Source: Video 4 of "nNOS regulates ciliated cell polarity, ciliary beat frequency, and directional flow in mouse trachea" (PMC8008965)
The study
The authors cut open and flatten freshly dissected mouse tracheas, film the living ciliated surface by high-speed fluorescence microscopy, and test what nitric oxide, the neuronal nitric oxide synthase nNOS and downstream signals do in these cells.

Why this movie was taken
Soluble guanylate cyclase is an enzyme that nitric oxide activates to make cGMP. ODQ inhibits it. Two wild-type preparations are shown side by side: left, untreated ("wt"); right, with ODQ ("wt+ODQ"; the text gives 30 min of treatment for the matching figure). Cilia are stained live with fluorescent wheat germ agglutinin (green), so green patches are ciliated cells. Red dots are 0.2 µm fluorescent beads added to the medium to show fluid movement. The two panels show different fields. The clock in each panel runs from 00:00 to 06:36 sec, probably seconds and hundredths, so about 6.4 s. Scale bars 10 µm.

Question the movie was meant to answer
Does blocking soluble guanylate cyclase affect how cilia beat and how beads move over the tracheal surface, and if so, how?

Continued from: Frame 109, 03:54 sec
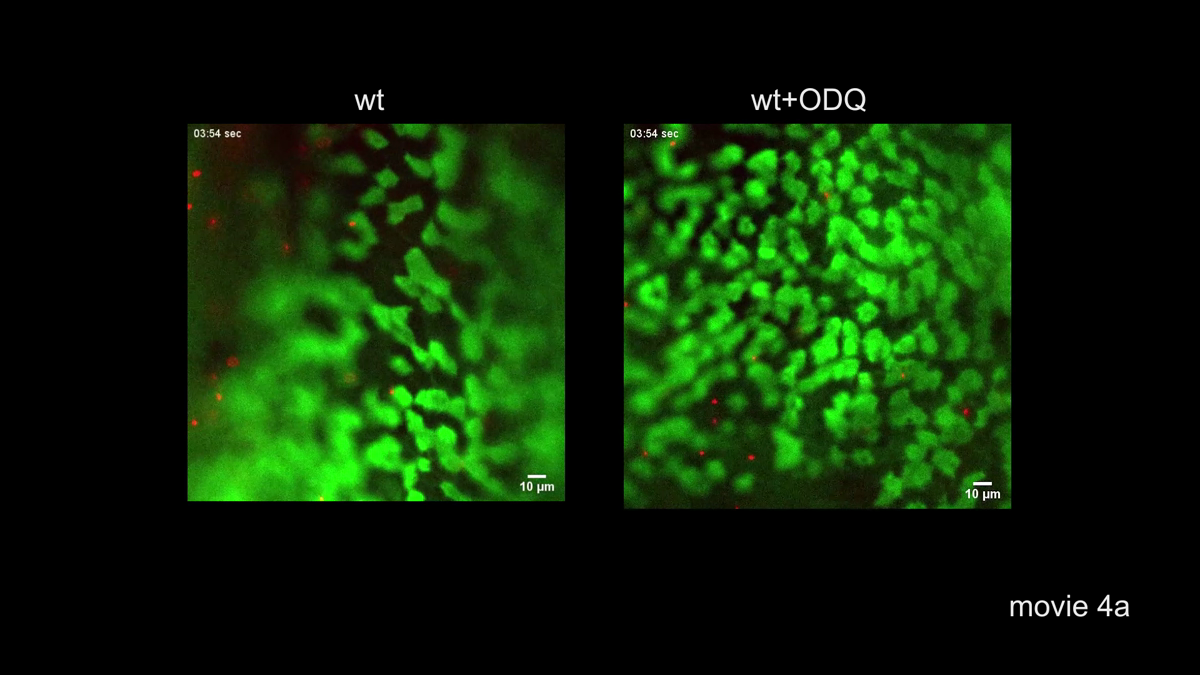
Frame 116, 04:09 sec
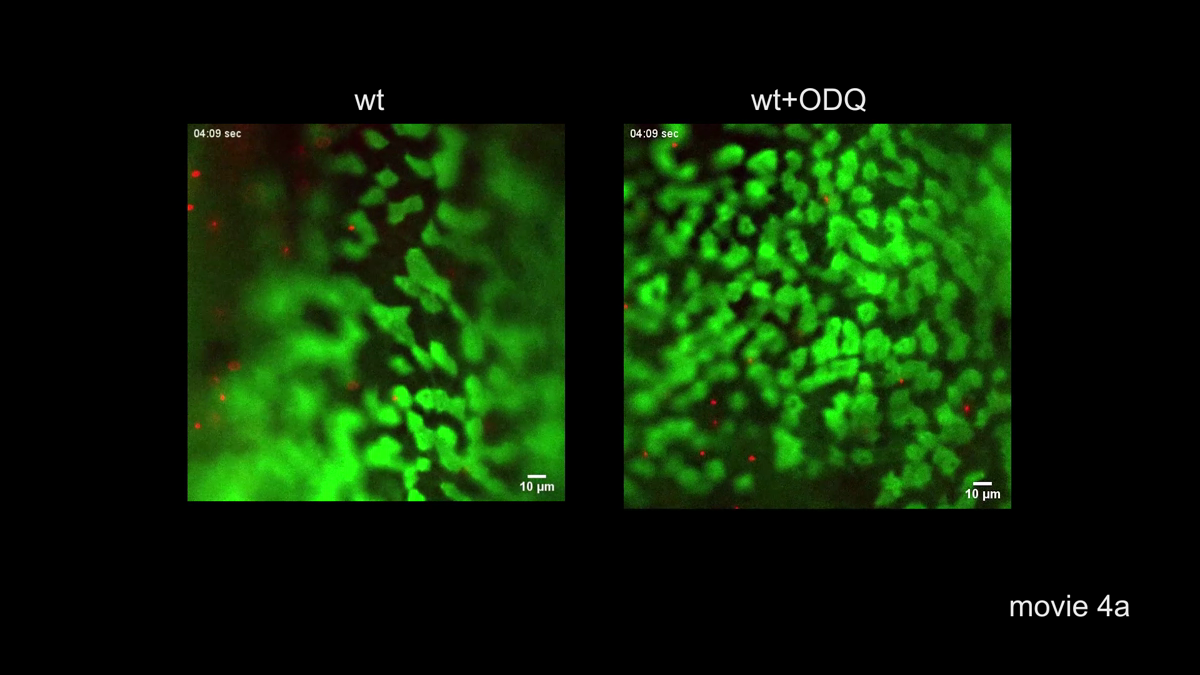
Cilia on the untreated epithelium keep the stream going at a gentle pace. Its beads hold their usual heading. One between the ciliated patches advances about 5 to 6 µm, another beside a patch about 4 µm, and most others about 1 to 2.5 µm.

The ODQ-treated epithelium still moves some beads, but unevenly. Two or three free beads among its ciliated patches shift about 2 to 2.5 µm along similar headings. The bead riding on a patch makes most of its return swing by about 03:58 and then rests downstream, part of its regular slow beat. Most beads over the sparser region shift by only 1 µm or less, including the two from the former clump. Drive may fall off away from dense cilia, although the blurred cells beneath these sharp beads suggest they lie at another height, and adhesion is also possible.

The slower beads overlap between tissues, so bead motion alone gives weak support here. The beat is clearer: about two cycles on untreated cilia, less than half of one on a typical treated patch.

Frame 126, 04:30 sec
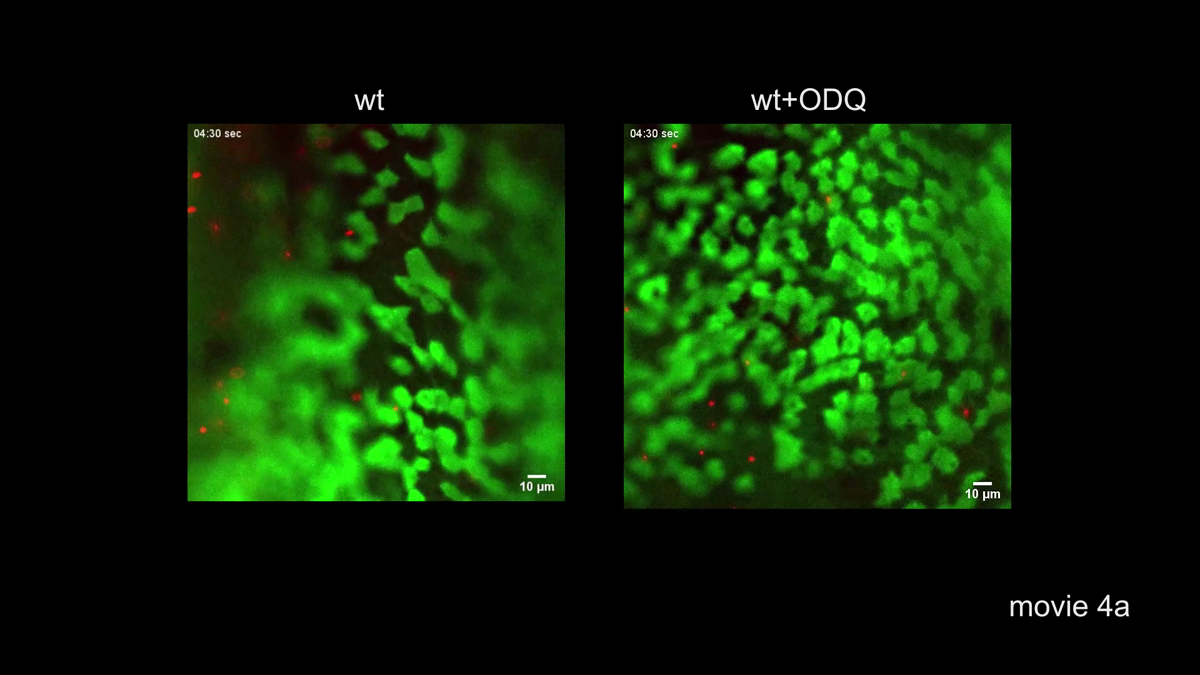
Cilia on the untreated epithelium keep the stream going, with about three beats in this interval: nearly all its beads hold the usual heading. A defocused bead among the patches covers about 7 µm, another beside a sharply seen ciliated cell about 5 to 6 µm, and most others about 2 to 4 µm. The defocused bead lies out of the plane of the sharp ones, which again fits speed varying with height.

On the ODQ-treated epithelium, free beads creep. Most shift 2 µm or less downstream, a few scarcely at all, with one faint bead reaching about 3 µm. The riding bead stays downstream until about 04:15, is swept roughly 5 µm upstream by 04:26 and begins to slip back by 04:30. This is the same slow cycle as before, about 37 counts after the last peak, so it reflects cilia that beat slowly with a long rest.

The typical untreated bead again moves about twice as far. Slowed beating and weaker transport occur together, as loss of cGMP support would predict.

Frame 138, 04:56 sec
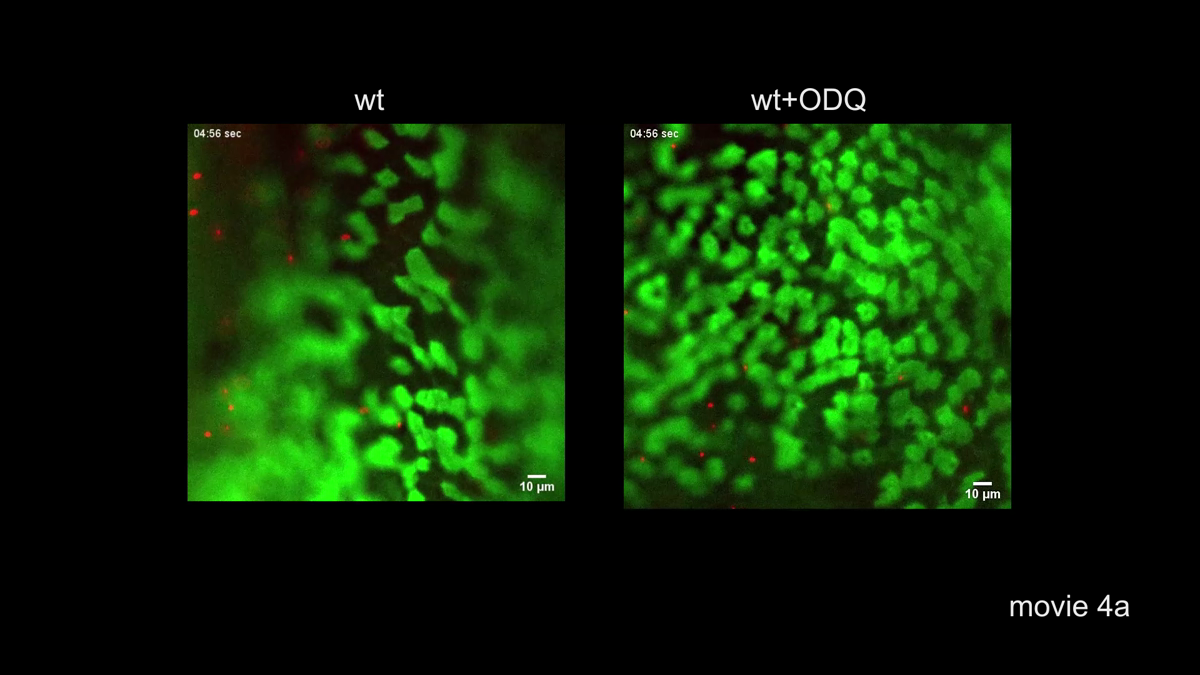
Cilia on the untreated epithelium keep a stream moving, with two beads among sharply seen cells covering about 8 to 9 µm, several others about 3 to 5 µm, and a few 2 µm or less. One bead beside an upper ciliated cluster veers about 3 µm off the shared heading, so flow may bend locally around individual cells. These cilia beat about four times in the interval.

On the ODQ-treated epithelium, two free beads among the ciliated patches move about 3 µm and most others about 1 to 2 µm, broadly the same way. The riding bead returns downstream early and then rests, completing the stroke whose upstream peak fell near 04:26. Patches beat at different slow rates, so free beads may be pushed at different moments; that would give staggered moves without any catch and release in mucus.

This again links slower beating with weaker transport when cGMP synthesis is blocked, with bead height, adhesion and choice of preparation as the remaining alternatives.

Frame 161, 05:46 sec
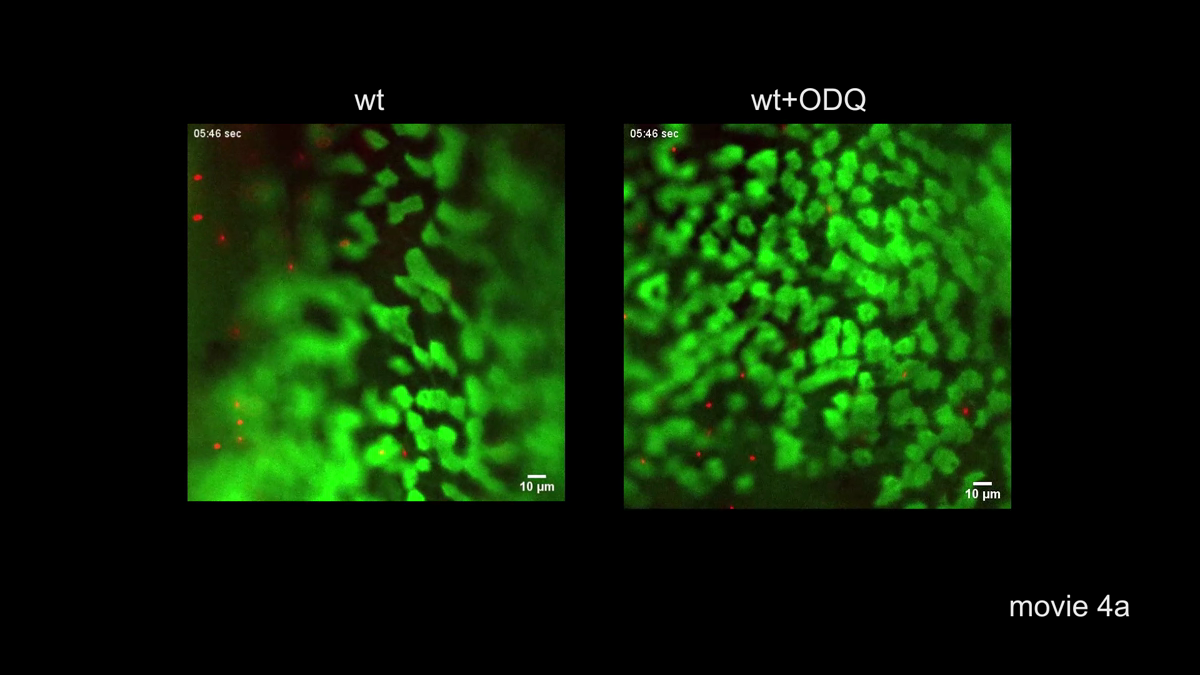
Cilia on the untreated epithelium still drive a shared stream, and its contrast with the treated tissue is clear over this longer interval. Four or five beads over the defocused epithelium travel together about 8 to 10 µm, while most others advance 3 to 6 µm and one barely moves. Two near sharply seen ciliated cells cover about 16 and 25 µm; the faster skims over a ciliated cell, where strokes could push it directly. The cilia beat seven or eight times in this interval.

On the ODQ-treated epithelium, two free beads advance about 4 µm, two others about 3.5 µm, and most 2 µm or less. The riding bead swings upstream at about 05:05 and again at 05:41, returning between, with little net travel. The spacing matches every earlier cycle, so the treated cilia keep a slow but steady rhythm rather than failing further.

The typical untreated bead moves more than twice as far. Slow beating that transports weakly fits reduced cGMP support, though height, adhesion and preparation could contribute.

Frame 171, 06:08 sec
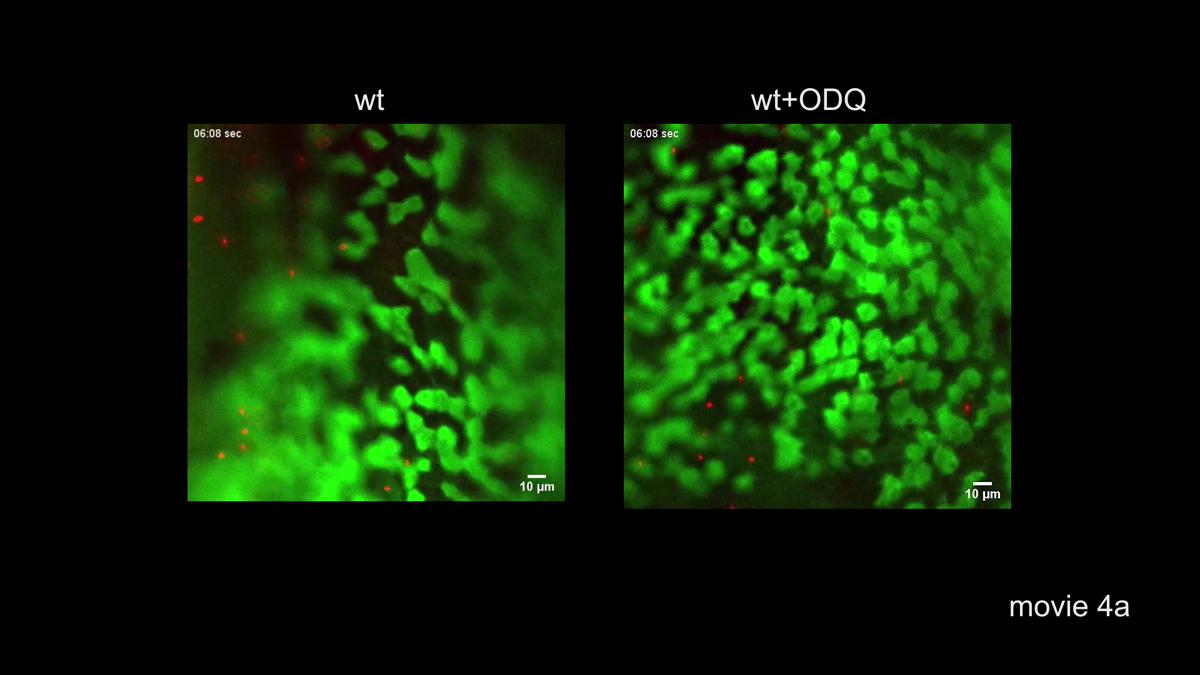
Cilia on the untreated epithelium still drive a continuous stream, beating about three times here, with one especially fast path near the ciliated cells. A bead there covers about 20 µm. A neighbour among the same patches covers about 5 µm, and five beads over the defocused epithelium advance together about 3.5 to 6 µm. Others move about 1 to 2 µm, which suggests slower fluid at their height, or adhesion.

Most beads on the ODQ-treated epithelium move 2 µm or less, with one faint bead reaching about 3 µm. The riding bead makes its return swing of about 3 to 4 µm soon after the 05:41 peak, is nearly done by 05:51, and rests. Regular repetition marks this as the slow ciliary stroke; capture by mucus is not needed. The other rocking clump also moves only with the beat, by about 2 µm in place.

The treated cilia therefore swing through a broad stroke but complete few of them, so slow beating accounts for weaker transport more readily than absent movement does.

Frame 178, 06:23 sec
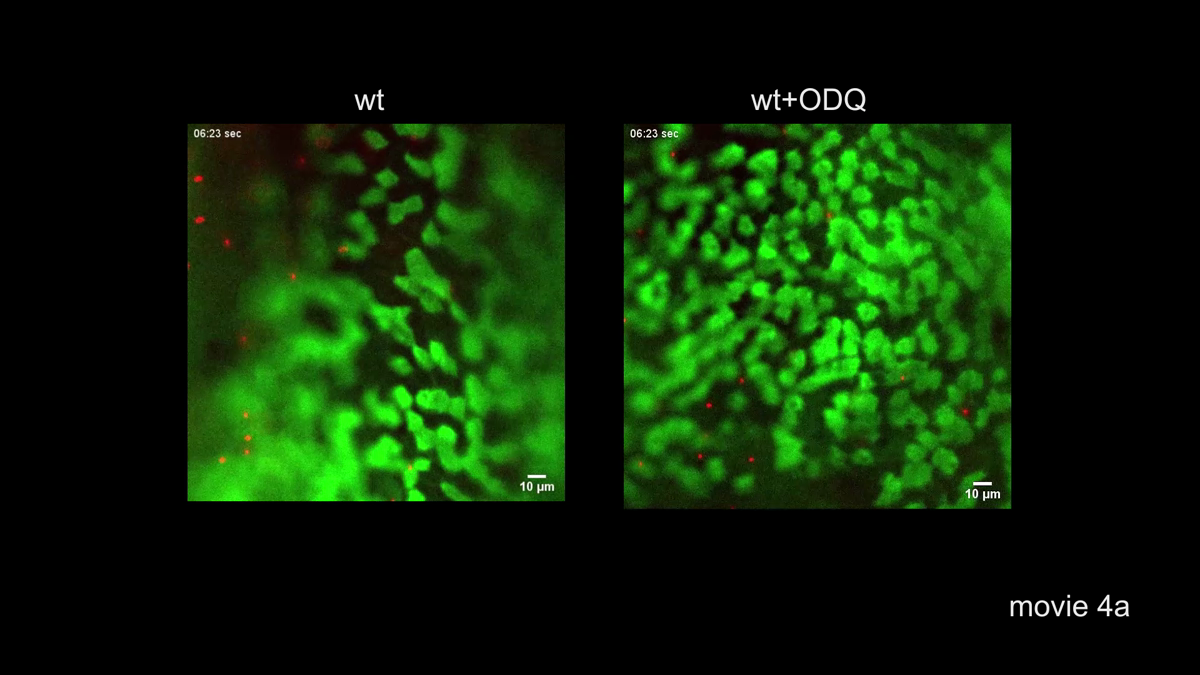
Cilia on the ODQ-treated epithelium keep their slow rhythm, but little of it becomes transport in this interval. The riding bead is carried about 4 µm upstream, peaks near 06:16, pauses until about 06:19 and then returns most of the way. This is its eleventh upstream peak, at the usual spacing of about 36 counts, so the cilia beneath it have kept one steady rhythm throughout. Free beads advance about 2 µm or less, several barely moving.

Cilia on the untreated epithelium beat about twice in the same time and maintain their stream. Five beads over the defocused region advance together about 2 to 4 µm, another beside a sharply seen cell moves about 3 µm, and one leaving the field covers at least 5 µm. Others move 2 µm or less, so slow beads still overlap between tissues.

Slow beating is directly visible on the treated tissue, and poor coordination may add to it, because neighbouring patches run at unequal rates. Adhesion, bead height and preparation remain alternatives for the weaker flow.

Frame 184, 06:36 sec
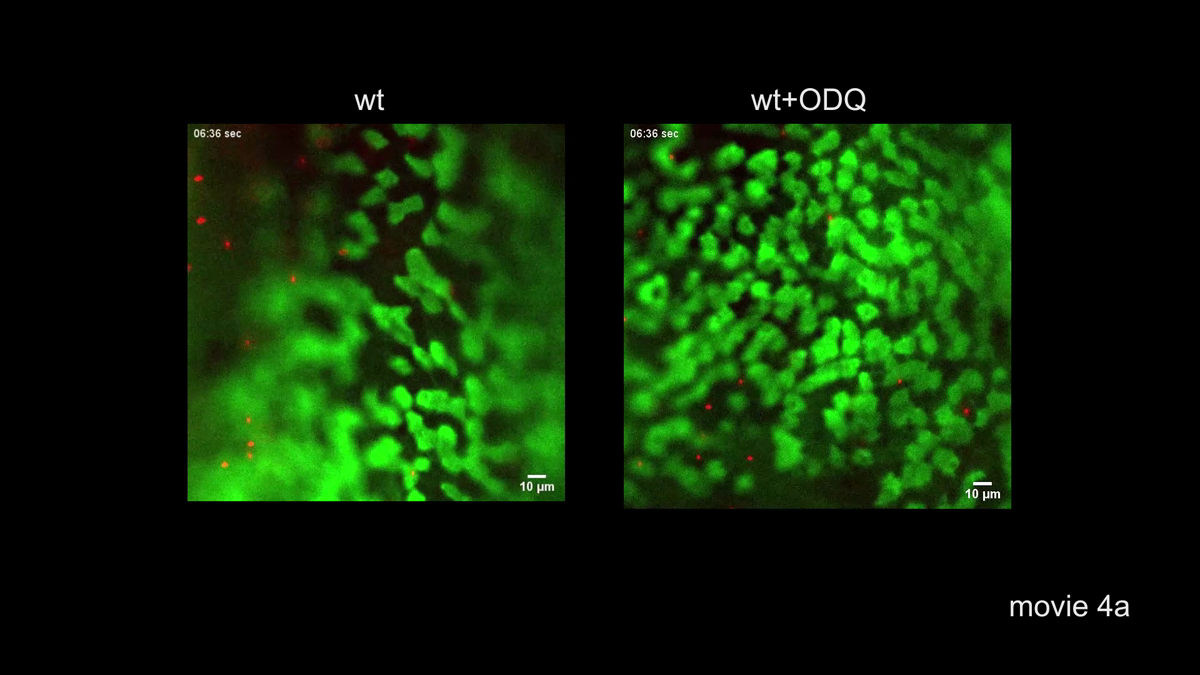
Cilia on the untreated epithelium still drive the stream, but unevenly along the tissue. Four beads over the defocused lower region move together about 2.5 to 3.5 µm, and one beside sharply seen ciliated cells moves about 3.5 µm along a similar heading. Beads farther up shift only about 1 to 1.5 µm or less, including one close to a sharp ciliated cell. Being near cilia therefore does not by itself ensure fast transport; height and mucus contact probably matter too.

On the ODQ-treated epithelium, no free bead moves more than about 1.5 µm, and the small headings differ. The riding bead settles back downstream within its slow cycle.

Across the movie, ODQ-treated cilia beat about five to six times more slowly than the untreated ones in view, and net transport is weaker, as expected if cGMP supports beat frequency. Strokes are still made and their pace does not fall with time. With one preparation each, unequal bead heights and possible adhesion, the movie cannot prove the drug is the cause.

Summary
Multiciliated cells, marked by wheat germ agglutinin, stand among unlabelled cells. Dynein bends their cilia, and aligned strokes drive fluid along the surface. Nitric oxide can support beating through soluble guanylate cyclase and cGMP; ODQ blocks that enzyme.

On untreated tissue the cilia beat fast, about once in 6 to 7 clock counts, and drove a directional stream from 00:00 to 06:36. One bead crossed more than 40 µm and left the field by about 01:14. A bead entering later covered about 56 µm, one beside the patches about 38 µm, and a lower group moved together roughly 20 µm between 04:56 and 06:36. Some beads crept.

On ODQ-treated tissue the cilia beat slowly, typically once in about 35 to 40 counts, with patches ranging from about 13 to nearly 100. One bead riding on a patch swung 5 to 7 µm back and forth eleven times, in rhythm with nearby cilia. Free beads still drifted one way: about 41 and 37 µm for the fastest, 18 to 27 µm for several others. A bright clump separated into two beads that both drifted. Ciliated cells stayed in place in both tissues.

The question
Yes, in these two preparations: beating is slower with soluble guanylate cyclase blocked, and transport is weaker but not abolished. The typical beat is five to six times slower. The clock rolls over at 60; if its counts are sixtieths of a second, the rates are about 9 and 1.5 beats per second, and if hundredths, about 15 and 2.5. The ratio is unaffected. The untreated value is a lower limit, because it is sampled only about three times per beat and comes from the few cells in focus. Typical bead steps were 1.2 to 1.7 times longer on untreated tissue in most intervals before 03:34, and about 1.5 to 2.7 times longer afterwards. Another untreated wild-type tissue filmed by the authors beat once in about 11 counts (mostly 7 to 24), still typically faster than this treated one. Bead height and adhesion affect the flow comparison, and one preparation per condition does not prove a drug effect. Strokes are visible, but their exact shape is not.

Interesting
1. Treated cilia slowed far more than transport did. Per beat, a treated bead advanced about as far as an untreated one or farther. cGMP may set mainly the pace, leaving each stroke effective. Confidence is high for the slow beat, low for the per-beat comparison because bead heights are unknown. Test: film beads at measured heights with faster sampling, before and after ODQ on the same cells.

2. The riding bead spent about two thirds of its time at the downstream side of its swing. Cilia may rest after the effective stroke, and blocking cGMP might lengthen that rest. Confidence is high for the timing, low for the cause. Test: high-speed side views of single cilia, with 8-Br-cGMP added to see whether the rest shortens.

3. Treated patches beat at very unequal rates, so neighbours cannot keep one phase, which might weaken flow. The other untreated tissue also varied widely, so this is not clearly a drug effect. Treated beat rate stayed constant through the film although several beads slowed, which argues against fading cilia. Test: map beat rate and phase across several fields per trachea, with and without ODQ.

